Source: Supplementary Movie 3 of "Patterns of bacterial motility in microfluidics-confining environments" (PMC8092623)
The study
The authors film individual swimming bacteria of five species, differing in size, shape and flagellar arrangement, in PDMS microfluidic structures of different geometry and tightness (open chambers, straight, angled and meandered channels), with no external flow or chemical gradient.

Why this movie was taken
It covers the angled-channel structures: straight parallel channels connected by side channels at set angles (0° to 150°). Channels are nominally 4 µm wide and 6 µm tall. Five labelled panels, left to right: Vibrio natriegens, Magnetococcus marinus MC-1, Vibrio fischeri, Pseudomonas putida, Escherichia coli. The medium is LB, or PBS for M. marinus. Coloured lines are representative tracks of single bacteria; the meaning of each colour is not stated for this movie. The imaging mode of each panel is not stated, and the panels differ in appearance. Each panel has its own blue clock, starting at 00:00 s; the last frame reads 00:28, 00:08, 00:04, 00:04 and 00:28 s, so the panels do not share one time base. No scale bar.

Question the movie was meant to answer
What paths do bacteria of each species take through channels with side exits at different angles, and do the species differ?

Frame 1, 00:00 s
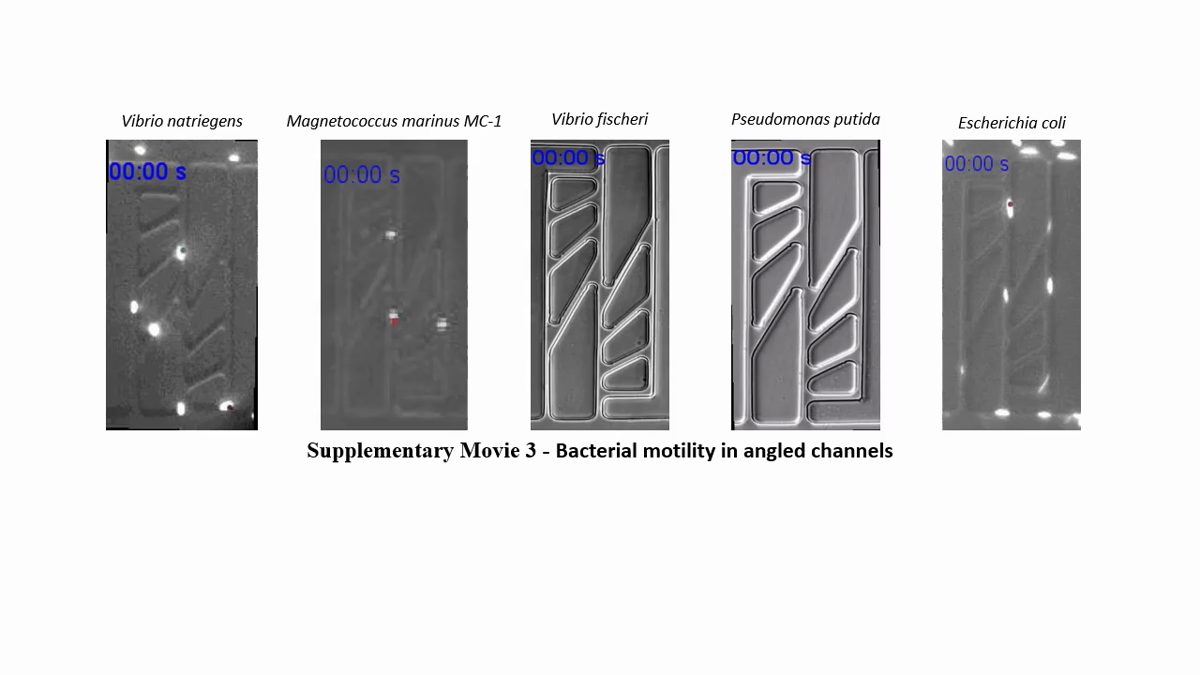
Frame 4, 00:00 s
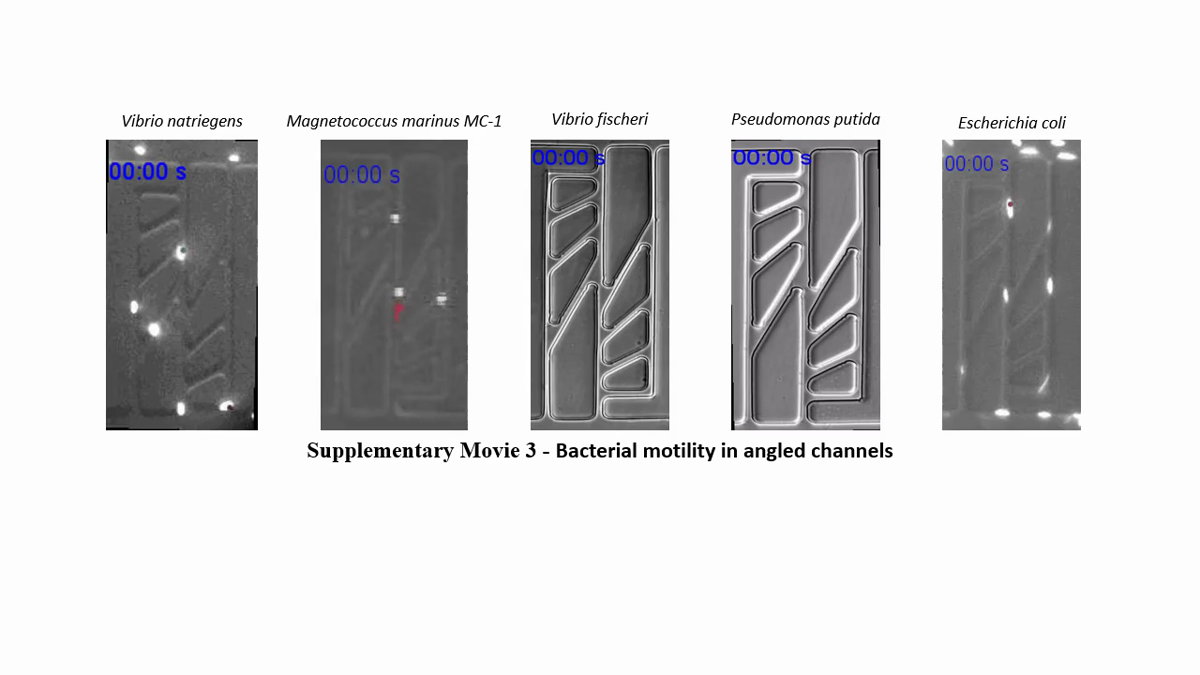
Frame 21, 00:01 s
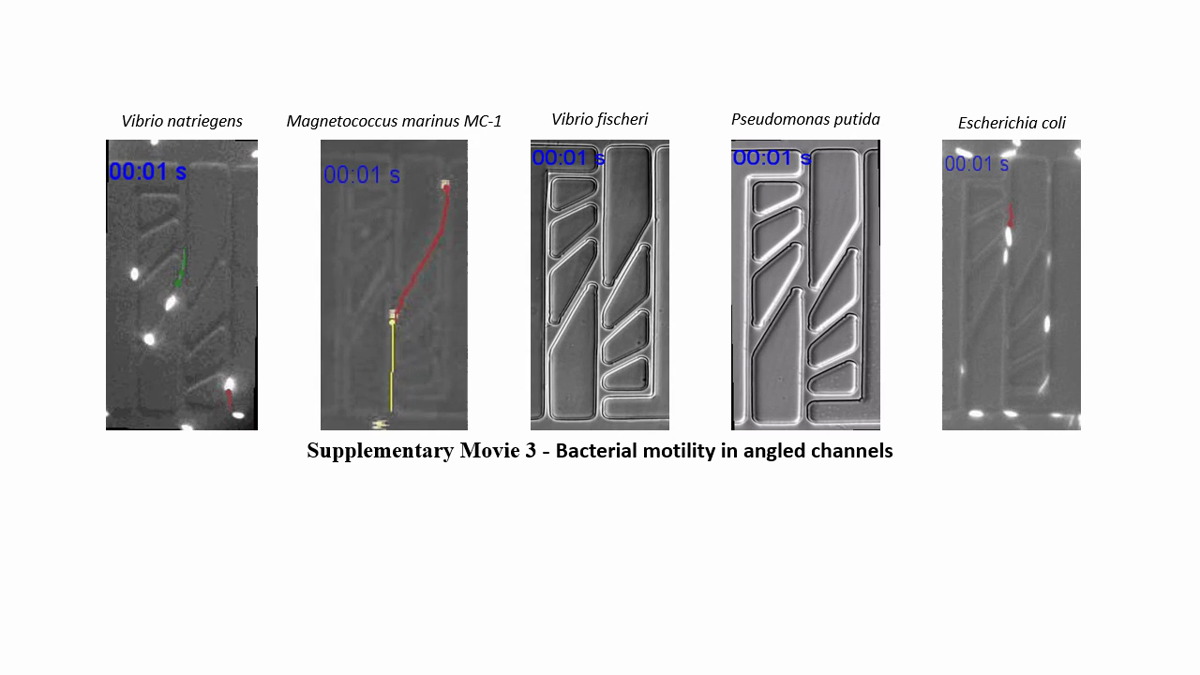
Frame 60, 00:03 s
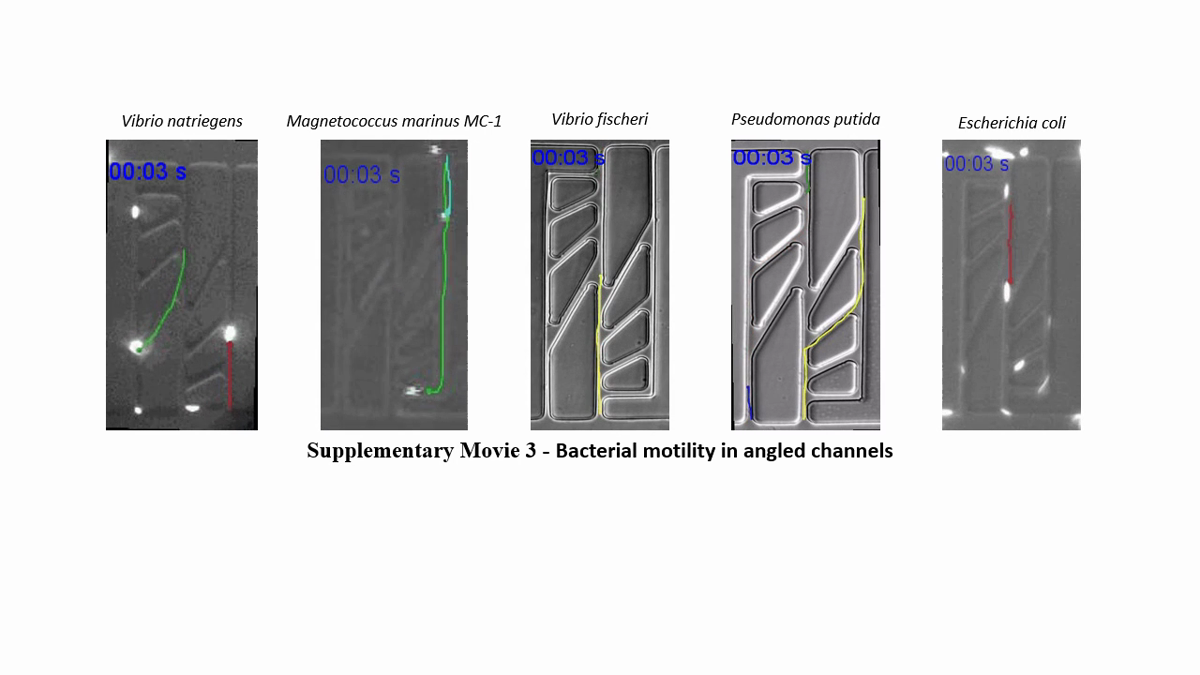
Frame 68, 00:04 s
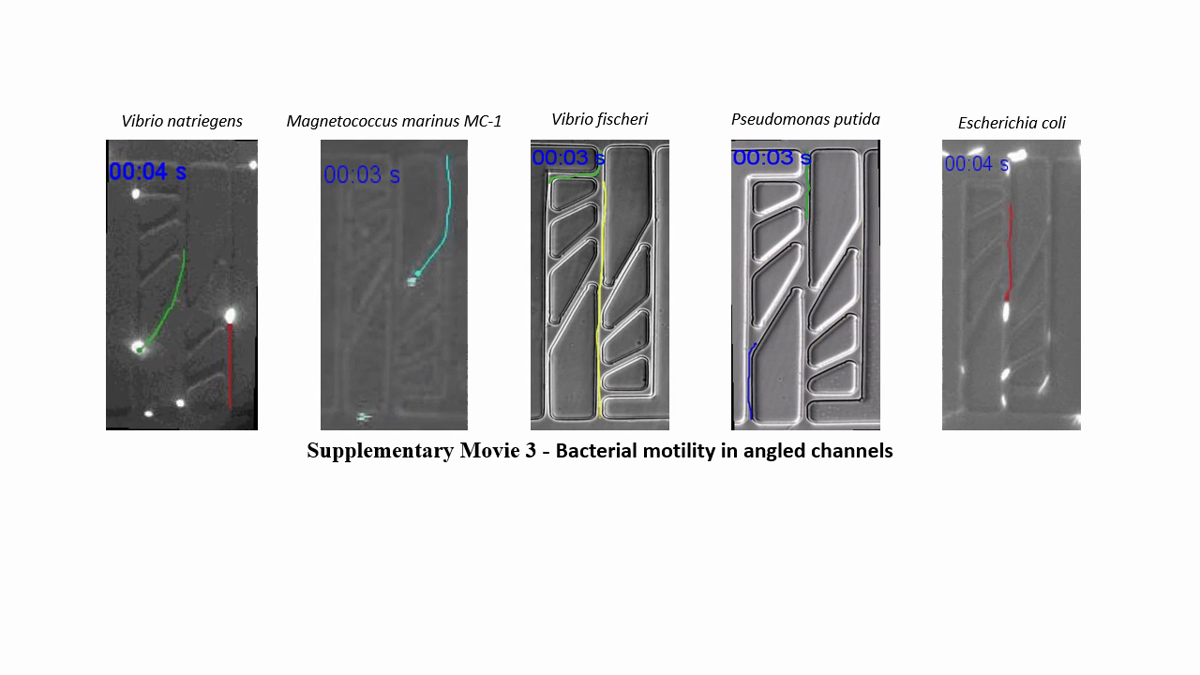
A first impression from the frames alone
Exit angle and turning handedness are completely coupled: every forward exit in this chip is a right-hand turn. Seen: all panels share one layout, in which passages join the outer channel on one side to the clock-end half of the central channel and the opposite outer channel to the other half, like a pinwheel. For a cell in any straight channel heading either way, every forward-leaning exit is to its right as viewed and every backward-leaning exit is to its left. The tracked forward exits of all five species are therefore all right turns. Known: flagellated cells near surfaces swim on chiral curves, and E. coli has been reported to favour the right-hand side of microchannels. Inference: the forward preference my notes credited to shallow angle and wall guidance could partly be a chirality preference, and this device cannot separate the two. The V. natriegens that nosed left into the transverse passage and backed out (frames 262-309) fits, but it is one case.

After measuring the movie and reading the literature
Chip design ties shallow exits to right turns
In this chip as filmed, every gently angled side exit lies on a swimming cell's right, so all 20 drawn exits of that kind are right turns by design; where cells rejoin a straight channel the gentle turn is to the left, and all 19 drawn tracks that got that far took it.

Do cells leave a channel through gently sloping exits because the angle is easy, or because swimming bacteria veer to one side? The test that would settle it, a mirrored chip, is not in this data.

The observation is right. All five panels show the same pinwheel of side passages with one slope. Whatever channel and direction a cell swims in, a forward-leaning exit is on its right on screen and a backward-leaning one on its left. Of the drawn tracks, 20 of 20 forward exits are right turns (V. natriegens 3, M. marinus 5, V. fischeri 3, P. putida 5, E. coli 4). This is forced: no forward-left exit exists.

The claim that the device cannot separate angle from hand overlooks the end of each passage. There the gentle branch is on the left and the sharp one on the right. All 19 drawn tracks that continued went gently left, as did three undrawn E. coli. A dominant right-hand preference is therefore unlikely. The authors picked the tracks, and this node offers no straight-on choice, so a small hand effect is not excluded. One V. fischeri cell even entered a passage by a sharp left turn (frames 130-158). The V. natriegens left probe is real, but is one cell.

Fig. 5C, read by eye, points both ways. M. marinus leaves at similar rates by right-hand 45-60° and left-hand 120-150° exits, and V. natriegens declines within right-hand exits alone; neither needs a hand effect. But E. coli is flat across right-hand 30-60° and drops only on left-hand exits, and P. putida does not fall steadily within one hand. There the confound stands. E. coli curvatures in equally tall plazas centre near zero with a clockwise lean (Fig. S4), while in Movie S1 one V. natriegens and one P. putida cell circle in opposite senses.

A second point: the labelled close-up in Fig. 1C is a mirror image of the movie and Fig. 5, and seemingly of its own parent image. 'Right' here means right on screen.

The paper draws this layout but, in the text searched, does not discuss hand. Fig. S16, which shows this experiment, and Fig. S2 were not opened. Right-side swimming of E. coli in straight lanes is known (PMC13078776). My verdict: a true design confound, created by the mask, harmless to the main angle conclusion for some species and unresolved for E. coli and P. putida; a caution, not a discovery about bacteria.

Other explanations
1. Chiral preference adds to the angle effect. For: E. coli keep right in lanes under bottom-surface influence (PMC13078776); the E. coli and P. putida patterns in Fig. 5C; the positive lean of E. coli in Fig. S4. Against: 19 of 19 left/shallow arrivals; 1 V. fischeri sharp left entry; M. marinus similar across hands; opposite circling senses of one V. natriegens and one P. putida track. As main cause about 3%; as a small contribution in at least one species about 20%. Untested.

2. The on-screen hand is an image flip. Fig. 1C's labelled close-up is the mirror of the movie and of Fig. 5A, and appears to be the mirror of the low-magnification image it enlarges. A half-turn cannot convert one to the other. So both orientations are in print and the absolute hand is unknown; the pairing of angle with hand survives a flip.

3. Track selection by the authors. It cannot create the geometric pairing but could hide sharp turns (about 60% likely to contribute). Three undrawn E. coli arrivals agree, too few to settle it.

4. Identity swaps explain the two ambiguous E. coli sharp turns: likely, not proved.

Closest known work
PMC8092623 (source, opened): same device and tracks; angle treated without the hand confound.
PMC13078776 (opened in passages): nearest on chirality. E. coli in PDMS lanes 6-44 µm wide swim on the right-hand side because of clockwise circling on the bottom surface. Differs: straight lanes, with and without a gradient, no angled exits.
DiLuzio 2005: not opened, known only through that citation.
PMC6478840 (T-maze): search opening only; branch choices under a gradient.
What is left as new: only the remark that exit angle and on-screen hand are paired at departures and reversed at arrivals in this chip. Five searches found no test of exit angle against hand.

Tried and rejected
Apparent M. marinus 90° left exit (frames 108-137): the cell arriving along the transverse passage seems to reverse at the centre while the magenta cell continues up. E. coli auto tracks 16 and 30 as sharp left entries: ambiguous. Side-of-channel bias: too coarse, no positive control. The 90° passage as an equal-angle test: reachable on either hand, but too few clear cases. Movie S1 hue-based handedness: only the large V. natriegens and P. putida circles were confirmed by eye; the other short tracks have mixed signs and are not relied on.

